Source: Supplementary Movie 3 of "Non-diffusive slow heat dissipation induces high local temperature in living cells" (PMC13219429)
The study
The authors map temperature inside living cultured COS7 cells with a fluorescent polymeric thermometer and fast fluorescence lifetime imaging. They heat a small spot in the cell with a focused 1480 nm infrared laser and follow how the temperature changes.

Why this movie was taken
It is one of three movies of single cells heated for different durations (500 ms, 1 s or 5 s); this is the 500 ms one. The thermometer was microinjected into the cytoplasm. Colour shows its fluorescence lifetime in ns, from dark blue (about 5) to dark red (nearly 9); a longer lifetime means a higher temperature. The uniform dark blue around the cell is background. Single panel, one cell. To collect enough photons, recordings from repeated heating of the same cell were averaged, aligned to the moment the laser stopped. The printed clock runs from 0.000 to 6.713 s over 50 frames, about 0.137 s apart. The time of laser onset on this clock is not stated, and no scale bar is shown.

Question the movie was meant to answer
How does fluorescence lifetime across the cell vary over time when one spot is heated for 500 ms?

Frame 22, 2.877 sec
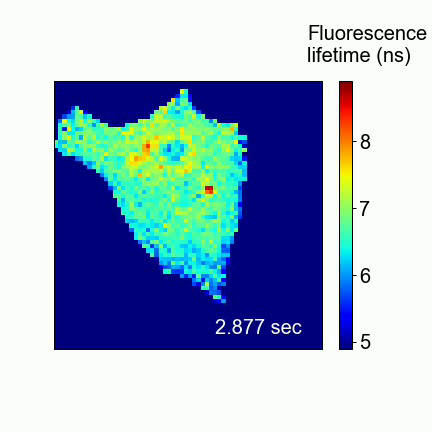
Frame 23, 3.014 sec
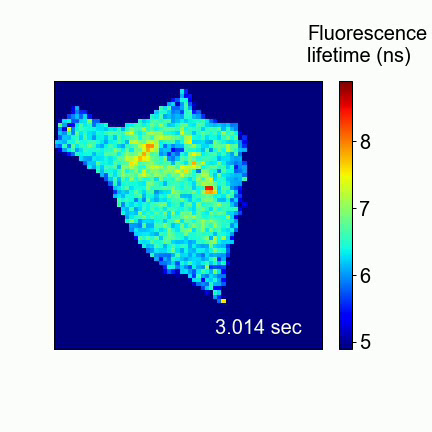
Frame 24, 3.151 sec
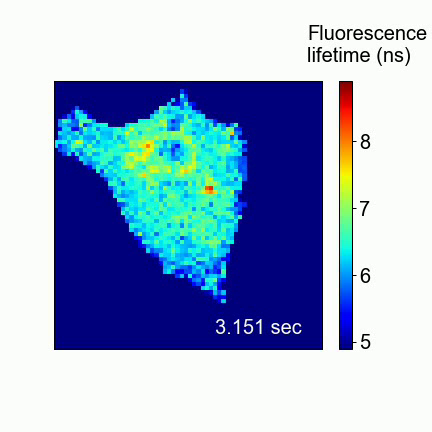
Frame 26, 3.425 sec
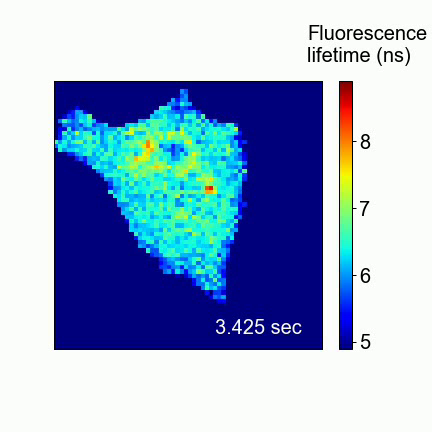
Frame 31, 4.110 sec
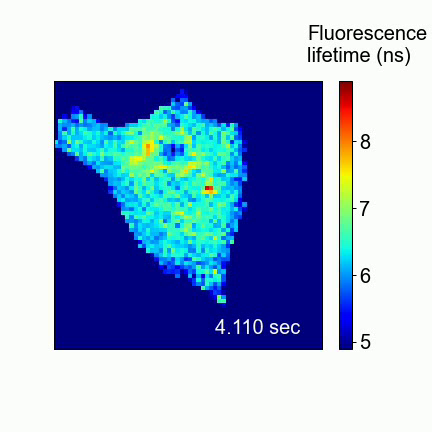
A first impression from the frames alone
A small whole-cell tail of raised lifetime outlasts the pulse by more than a second. Seen: about 30% of the rise remains at 2.877 s, about 7% at 3.151 s and about 2% at 4.110 s (values from the notes' whole-cell averages), so recovery is a fast drop followed by a slow tail. Established: in water, heat leaves micrometre-sized regions within milliseconds, so a tail this long needs another store or process. Inference: candidates are warmth stored in the heated column of medium and the coverslip, slow polymer rehydration, or slow heat release by crowded, membrane-filled cytoplasm. The notes report a larger remaining share after 1 s and 5 s pulses in other cells. That argues against a fixed polymer lag but does not separate stored medium heat from a cytoplasmic effect.

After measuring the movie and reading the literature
Heated cells keep a faint seconds-long warmth
After a half-second laser pulse this one cell keeps a small excess of thermometer signal for about one and a half seconds; the paper already reports such tails as its main result, and whether they come from the cell or partly from laser-warmed water above it is not settled.

A cell heated at one spot for half a second cools mostly within a few tenths of a second, but not completely. In this one cell the whole-cell excess is 11% of its peak in frame 23, 7.8% in frame 24 and about 2% by frame 31, then fades into noise. Frame 24 stands 14 times above baseline scatter, frame 31 about four times. The cell ends at its starting level, so drift is not the cause. The 30% in frame 22 mixes image rows read at different times around the shutter closing; the authors discard the first frame after the drop.

The tail repeats in 5 of 5 other cell movies. In this cell it is broad, with no surviving hot spot.

None of this is new. The slow tail is the paper's title result, and Fig. 4b,c plots this experiment with its duration dependence. A lagging probe is unlikely: response under 9 ms, fast recovery after 0.1 s pulses and agreement of two other dyes.

The cause is untested here. It needs thermometer solution heated in the same open dish, fixed cells and a conduction model with glass; none could be run. What I could run is a water-only model of heat left along the laser's path, which the authors' 0.65 um sphere omits. Amplitude was set on heating frames and the stop time through the first frame after the drop. It is large enough in 1 of 4 whole-cell movies, this one: observed/model is about 0.8 to 1.6 s, but 0.34+-0.15 later, so its late tail is too long. In 3 of 4 movies, with 1 or 5 s heating, it is too small before 1.6 s, by up to 1.6 times, and in those its rise is too fast. The paper's 5 s cytoplasm and outside-heating curves also lie above it.

In its favour, the model gives longer tails after longer heating, little dependence on small region size and a shorter tail in a 50 um column like the liposome chamber. Those features alone therefore do not prove non-diffusive release.

Other evidence favours a cell-dependent part: vesicles cool faster than cytoplasm, and the nucleus in Movie 7 keeps a warm centre for hundreds of milliseconds. The single liposome movie cannot decide, because its baseline drifts.

Verdict: confirmed and already published. For this short pulse, ordinary heat in the medium could be enough in size; for longer heating it was not enough in my model.

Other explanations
1. The authors' non-diffusive cytoplasmic heat release (RNA, large structures): about 0.3 as the main cause here.
For: vesicles and liposomes cool faster, the nucleus is slower and transcription block speeds it; the column is too small in 3 of 4 movies; nucleus centre 0.35 against 0.13-0.16 degC farther out at 0.5-0.8 s.
Against: their conduction calculation uses only a 0.65 um heated sphere and argues that duration cannot matter, which omits heat outside the imaged plane. Vesicles warm about twice as much at the same power (by eye), so normalising exaggerates the difference in absolute tail. Their 0.1 s pulse leaves almost no tail, as the column model also gives, so that does not separate the two.
2. Slow polymer rehydration: about 0.05. For: a lifetime probe can lag. Against: response under 9 ms, fast recovery after 0.1 s pulses, Rhodamine B and Cy3 agree.
3. Baseline or alignment artefact: under 0.03 for the tail; real for the 30% at frame 22.
4. Coverslip or objective warming: about 0.07; not modelled and not separable here. The remaining 0.05 is for causes not listed.

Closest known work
PMC13219429 (source; opened) is the nearest: same cell, same tail, same duration dependence, so nothing is left as new in the observation. What is left is an untested alternative cause: the authors call the tail non-diffusive and, in the parts read, do not model the heated water column.
PMC11609584 (review of heating in live imaging; opened by keyword passages): passages concern IR-laser methods; no seconds-long tail or column explanation in them.
Not opened, abstracts only: PMC11082174 (IR-laser heating and thermometry in PC12 cells); PMC7242542 (review of the 10^5 gap); PMC6659641 (Aplysia neurons, decays of about 1 s and 17 s from the cell's own heat).

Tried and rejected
Baseline drift: rejected, end level equals start level. Single exponential: rejected in 4 of 4 whole-cell movies. Saturation: no saturated pixels near the spot at peak. Lingering hot spot as the source of this cell's tail: rejected.
Column conduction as the full cause in all movies: rejected, too small in 3 of 4.
Row-by-row timing in the conduction fit: no consistent gain (sum of squares 148 against 151 here, slightly worse in the other three), although the top-to-bottom difference at frame 22 is plain.
Liposome movie as a clean negative: not accepted. Fluorescence rises throughout (0.23+-0.05 units/s before heating) and the residue at 0.5-1 s is -3%, -1% or +12% depending on baseline. Two of the three baselines do show no tail.
Local gradient in Movies 6-7: maps are floored at 0 and capped at 5 degC. Movie 6's centre was picked from frames just after the stop, so its excess is biased upward; only Movie 7 (1 of 2) is free of that choice.

